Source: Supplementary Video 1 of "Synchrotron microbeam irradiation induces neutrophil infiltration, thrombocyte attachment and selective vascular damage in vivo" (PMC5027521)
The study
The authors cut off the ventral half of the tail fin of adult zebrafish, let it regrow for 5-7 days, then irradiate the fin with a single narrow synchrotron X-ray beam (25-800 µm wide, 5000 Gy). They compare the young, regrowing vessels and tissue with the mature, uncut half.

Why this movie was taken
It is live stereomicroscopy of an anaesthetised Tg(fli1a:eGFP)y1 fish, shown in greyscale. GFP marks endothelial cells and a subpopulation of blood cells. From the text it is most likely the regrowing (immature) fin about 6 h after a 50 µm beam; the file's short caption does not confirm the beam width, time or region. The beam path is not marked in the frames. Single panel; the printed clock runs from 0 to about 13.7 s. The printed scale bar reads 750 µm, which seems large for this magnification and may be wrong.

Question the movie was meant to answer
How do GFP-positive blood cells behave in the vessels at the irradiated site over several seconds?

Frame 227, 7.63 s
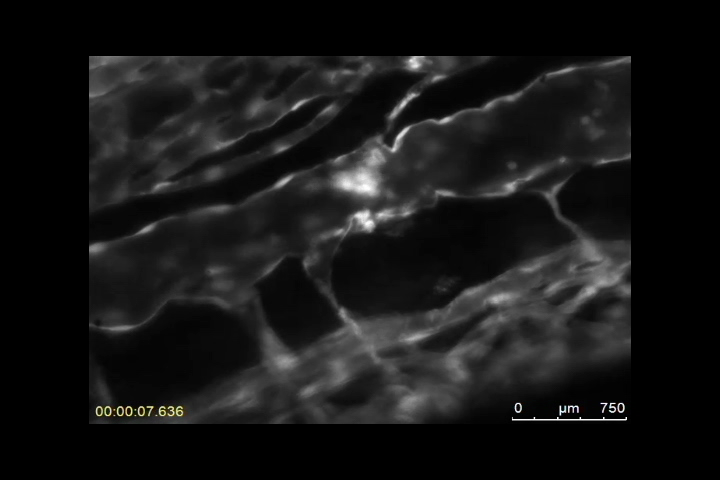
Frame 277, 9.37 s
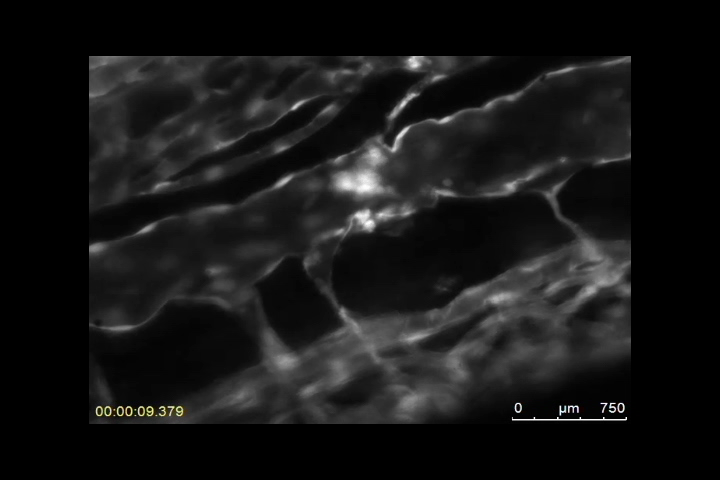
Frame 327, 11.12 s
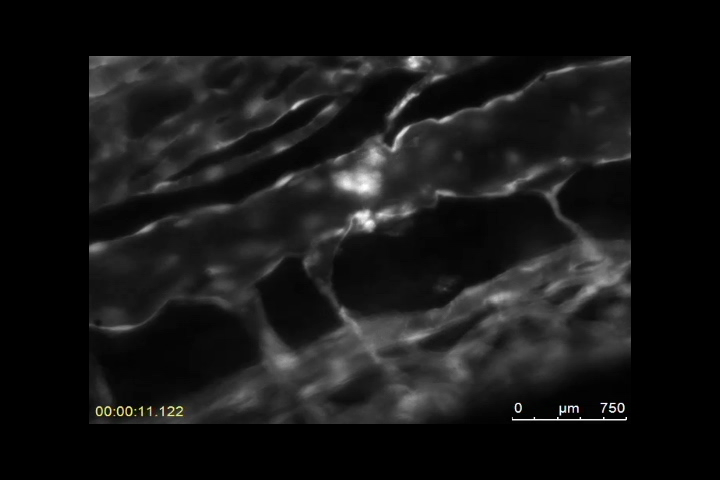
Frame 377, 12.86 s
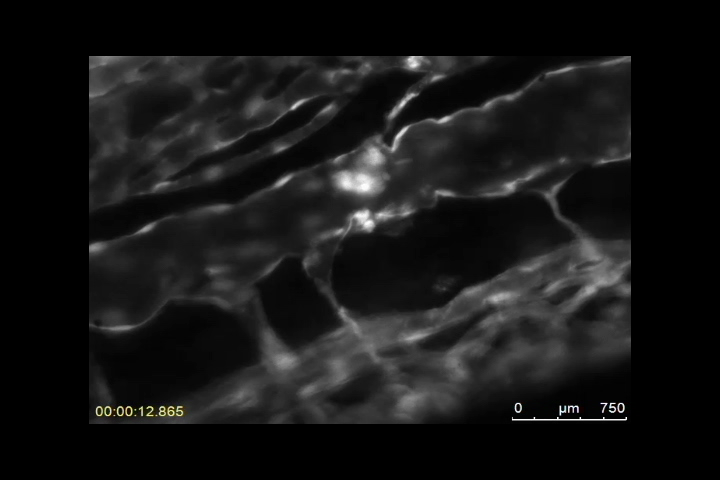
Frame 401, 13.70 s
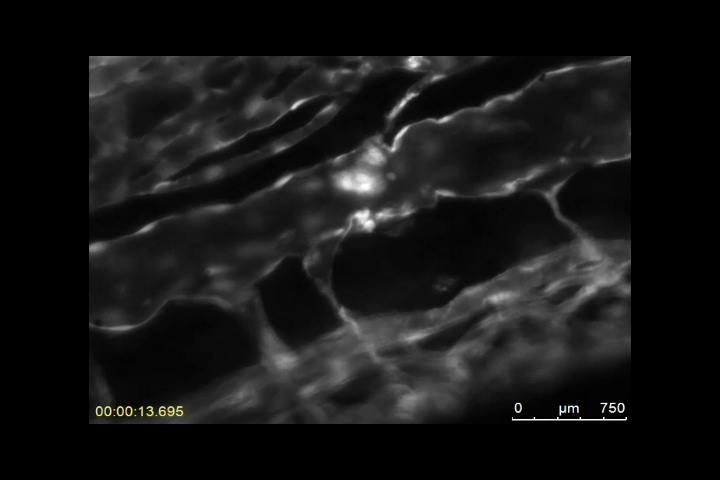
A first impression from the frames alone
GFP-positive cells repeatedly occupy and leave the same downstream edge of the mass. Frames: a cell at the edge by about 8 s leaves at about 9.9 s. A second, distinct from about 10 s, leaves at about 10.75 s. A third is present from about 12.3 s to the end. Each drifts by less than its own width while held, and the two that leave then join the stream. The core does not visibly shrink. Inference: the mass may be a stable core with an exchanging, loosely attached shell on its sheltered side. In established thrombus models, a firmly packed core can carry a loose outer shell. The alternative is purely hydrodynamic: slow or recirculating flow behind an obstacle can hold cells without adhesion. Few events were seen and no arrival was watched.

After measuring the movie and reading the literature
Blood cells cling briefly, then leave a clot
In one X-rayed fish vein, single glowing blood cells, probably clotting cells, hang for about one to two seconds on the sheltered side of a clump and two are seen to let go into the stream, as the authors themselves report for this movie.

What cannot be tested here comes first. There are no inert beads, no adhesion block, no second colour and no depth, and the paper's other three movies do not show such a clump closely. The observation can be checked; its cause can only be inferred.

A 50 µm X-ray beam leaves a bright clump of GFP-positive blood cells in a vein of the regrowing fin. The first reader listed three single cells on its downstream edge. All three are there and held, and two of three are seen to leave. The first creeps at 2.4 px/s from at least 8.0 to 9.8 s, then departs at 112 px/s. The second is held about 0.7 s at 9.5 px/s, then departs at 193 px/s. The third emerges from the clump's glare and stays to the end. Drift and repeated frames do not explain this.

The reading needs correcting. The sites are neighbours along one edge. The first cell may have crept from a deposit on the lower wall, moving more than its own width. The one arrival that can be watched is on the upstream face, slowing from 152 to 30 px/s before it merges. None lands downstream.

Weak adhesion is my best inference, at about 0.65. Release is abrupt in both departures, and none of 14 downstream tracks steps backward as an eddy would make some do. Against it, one cell starting about 8 px from the held sites moves slowly, at 36 px/s, and two fast neighbours first appear at the rim of the glare, so they are imperfect controls. Simulation predicts stagnant zones beside a thrombus, so flow alone remains possible. A stable core with an exchanging shell is not shown: the inside is glare, its area may fall by about 10%, and one-way shedding fits at least as well.

The paper already reports the essential event. It says the cells 'continuously attached and detached', and its supplement puts three arrowheads along this edge in a still of this movie. Figures 2 to 6 add the clump, cell identity, tissue damage and perfusion, but no timing. Loose surface platelets over a consolidated core are established in mammals, and thrombocyte clumps embolise in larval zebrafish veins lacking fibrinogen.

What is left is a few hold times and speeds from one fish, with a hint, from one arrival and two departures, that cells join upstream and leave downstream. The observation is sound, but it is what the movie was published to show.

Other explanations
(1) Hydrodynamic holding in slow fluid, no adhesion, about 0.25. For: simulation finds stagnation zones up- and downstream of a thrombus (PMC3788741); the slow 36 px/s cell. Against: 0 of 14 tracks step backward, release is abrupt. Depth is unresolved; not excluded.
(2) One-way shedding from a loosening clump (about 0.4, overlaps adhesion). For: cell 3 emerges from the mass, cell 2 is uncovered as cell 1 goes, the 140-level area falls about 10%. Against: one upstream arrival; authors report attachment too.
(3) Stable core with an exchanging shell, in the strict thrombus-model sense (about 0.2, overlaps adhesion). For: persistent bright mass with loose rim cells. Against: 0 arrivals at the downstream edge, no activation marker, nothing visible inside the glare, 14 s of film.
(4) Artefact of repeated frames, interlacing, focus or drift: about 0.03 for cells 1-3.
(5) Cells only passing behind the glare: about 0.03 for cells 1-3, which pause for 0.7-1.7 s or more.

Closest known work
Nearest: PMC5027521 (opened, source): same movie, same edge arrowed, attach/detach stated. Left as new: hold times, speeds and the up/downstream hint only. PMC6763557 (opened, passages): review; platelets on the thrombus surface stay loosely attached via GPIb while a core consolidates, with stop-and-go motion; mammalian, mostly arterial. PMC3788741 (opened, passages): simulated stagnation zones either side of a thrombus; the flow rival. PMC7826895 (opened, passages): larval zebrafish venous laser injury, clumps of thrombocytes embolise, without fibrinogen; not single edge cells. PMC13004377 (opened, passages): core-and-shell model in which weakly activated platelets detach; computational. PMC8745592 (search result only, not opened): Syk and shell stability in vitro.

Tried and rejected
Fixed-box tracking follows the glare once a cell merges with it, so cell 2 before frame 293 and cell 3 before about frame 345 are not claimed as separate cells. Mass area is not decisive: thresholds disagree. Two fast cells as clean passive controls: downgraded, since both first appear at the rim of the glare. The automatic linker joins separate cells at times (for example its 274-302 track contains cell 1 before and after release), so only its direction count and isolated tracks are used. Micrometre values not used: the printed 750 um bar and the supplement's 20 um bar disagree. Linking the arrival to a later departure: rejected. Dwell-time statistics: too few events.

